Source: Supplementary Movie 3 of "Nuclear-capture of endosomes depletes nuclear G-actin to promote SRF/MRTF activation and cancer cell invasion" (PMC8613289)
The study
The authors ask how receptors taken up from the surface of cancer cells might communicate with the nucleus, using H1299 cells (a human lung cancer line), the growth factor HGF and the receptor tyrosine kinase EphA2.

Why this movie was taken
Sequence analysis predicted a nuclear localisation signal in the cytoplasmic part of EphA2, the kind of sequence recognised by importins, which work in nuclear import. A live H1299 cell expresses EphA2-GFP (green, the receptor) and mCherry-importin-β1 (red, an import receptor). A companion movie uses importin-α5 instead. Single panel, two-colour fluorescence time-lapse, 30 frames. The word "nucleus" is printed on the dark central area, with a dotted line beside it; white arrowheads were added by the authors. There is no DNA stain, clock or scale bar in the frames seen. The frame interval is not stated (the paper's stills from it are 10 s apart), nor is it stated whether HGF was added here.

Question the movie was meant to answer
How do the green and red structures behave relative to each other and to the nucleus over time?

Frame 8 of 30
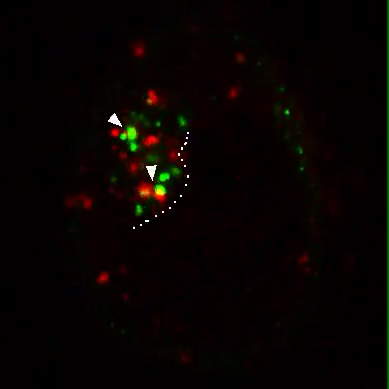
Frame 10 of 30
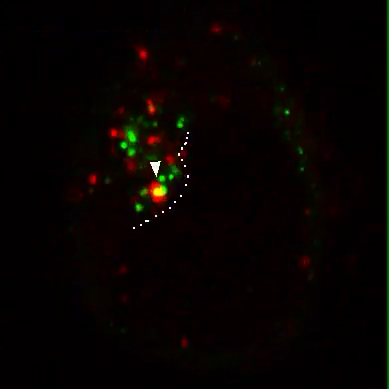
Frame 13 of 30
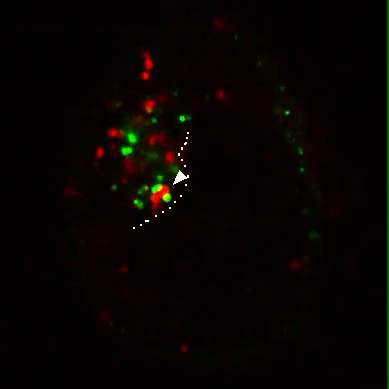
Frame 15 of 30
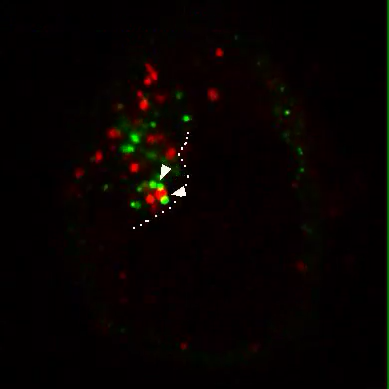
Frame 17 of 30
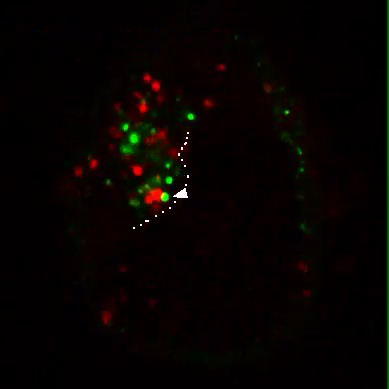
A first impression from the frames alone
One importin-β1 body may act as a fixed hub that EphA2 vesicles dock on, leave and re-engage. Seen: the importin-β1 body stays nearly in place while EphA2 vesicles come and go. Two EphA2 lobes flank it by frame 13, one departs by frame 17, one stays with a narrow crescent of overlap to frame 24, overlap is lost at 25 and resumes from 26 to 30. At frames 24-25 either the docked vesicle swung upward or a lobe of the neighbouring EphA2 doublet replaced it. Inference: this resembles repeated tethering or kiss-and-run between two organelles more than cargo loading onto a soluble carrier. If the mCherry body is lysosomal, endosome-lysosome contact would look the same. Both readings leave the role of the localisation signal open.

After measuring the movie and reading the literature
Receptor vesicles linger beside importin-marked bodies
In one cell, vesicles carrying the receptor EphA2 stay beside a cluster of importin-β1-tagged bodies near the nucleus in almost every frame, but the cluster is several moving bodies, and the contacts last no longer than crowding alone can give.

The first reader described one fixed importin-β1 body on which EphA2 vesicles dock, leave and re-engage. The adjacency is seen; the hub is not established. The decisive tests went against it. Same-pair contact lasts up to 14 frames in 2 of 35 red-green pairs, both at this cluster, but displacing the green tracks by 12 or 18 px gives runs at least that long in 10 of 16 displacements. Overlap at the cluster is matched by 8 of 48 shifts, and in frames 12-30 by 24 of 48. An earlier, more favourable version of the overlap test had unequal denominators and is withdrawn.

What is seen, in 1 cluster of 1 cell: some EphA2 signal touches the red edge in 28 of 30 frames, and one vesicle stays 7-9 px from the main red lobe from frame 12 to 24, drifting left with it. Matching printed stills to frames suggests about 1 s per frame, so roughly 12 s (inference). A second vesicle flanks the cluster and leaves. Overlap in frames 1-11 is high (3 of 48 shifts reach it), and the two longest pairs are here, so a real tether remains possible.

What fails: the red object is not one body, since another comes in during frames 6-10 and separate lobes follow. It moves 1.2-1.4 px per frame, hardly less than its neighbours. The single loss of contact, frame 25, lasts one frame; the vesicle either swung or was replaced by a lobe of the neighbouring doublet. Size favours replacement, summed brightness allows a swing with merger.

In the importin-α5 movie, no pair of 138 reaches 8 frames, although one red dot looks persistent by eye.

I therefore favour crowding in one optical plane (50%), then endosome-endolysosome apposition (30%). The latter is plausible because the red bodies are discrete while the nucleus is nearly dark, red tags persist in lysosomes and activated EphA2 goes there. Identity, tethering, transfer and the role of the localisation signal are untested.

The paper already reports extended contact, and Fig 3g shows this cluster; Supplementary Fig 1 adds blots, not importin imaging. In the passages read there is no dwell time or chance control. The nearest outside paper opened, on endosome-lysosome kissing, shows the same geometry with content transfer. What is left is a caution: extended contact in this movie needs a chance control and an organelle marker.

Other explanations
(1) Endosome-endolysosome apposition or tethering with partner exchange, about 30%. For: red bodies are discrete and vesicle-sized; nuclear red is low (5-6 levels, background ~2) with no clear rim, against 123 in the importin-α5 nucleus; KPNB1 was put in mCherry-N1; red tags can be cleaved and accumulate in lysosomes; ligand-activated EphA2 reaches Rab7/LAMP1 compartments. Against: no marker, no transfer, dwell not above the shift control. (2) Authors' reading, NLS-linked engagement of importin-β1 structures, about 12%. For: co-immunoprecipitation reduced by NLS mutation. Against: no mutant importin movie; no direct binding shown, as the authors concede; contact not above chance here. (3) Annulate lamellae or similar pore-complex foci, about 4% (abstract only). (4) Imaging artefact as the whole explanation, about 4%: drift and splicing rejected; faint rings of green vesicles in the red channel show that bleed or compression can make the thin yellow crescent, but not separate bodies. Tests that need new data: z-stacks, LAMP1/Rab markers, NLS mutant with importin, tether perturbation.

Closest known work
PMC8613289 (source, opened): same cluster and extended contact; lacks partner exchange and a chance control. Nearest outside it: PMC5026700 (opened, passages): live endosome-lysosome kissing and fusion, with lysosomes often close to endolysosomes made by earlier kissing; same geometry, but dextran labels and content transfer, no EphA2 or importin. PMC8186482 (opened, passages): tethers and pores as basis of kiss-and-run, EM. PMC4579783 (opened, passages): nuclear-envelope-associated endosomes with low motility, contacts and apparent fusion; toxin cargo, no pore-marker co-localisation. PMC4560775 (opened, passages): EphA2 to late endosome/lysosome. PMC10085801 and PMC3931630 (opened, passages): cleavage of red tags in lysosomes. PMC4671610, PMC9359993: search abstracts only. Left as new: only the details of one ambiguous cluster.

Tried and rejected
First cluster-overlap test (0.319 against max 0.271) was biased by unequal denominators; redone in a check and no longer significant. Touch test against 13-30 px shifts: passes, but far shifts leave the dense zone. Same-colour pairs as a dwell control (longest run 3): unfair, because touching blobs of one colour merge in detection. Boxed green sums at 24-25 double-counted; redone with watershed. Blob linking broke the main lobe at 15-16, so run lengths are lower bounds in real and shifted data alike. Splice at 24-25: rejected. Movie 1 as positive control: saturated red. The shift test has no independent true-contact positive control.

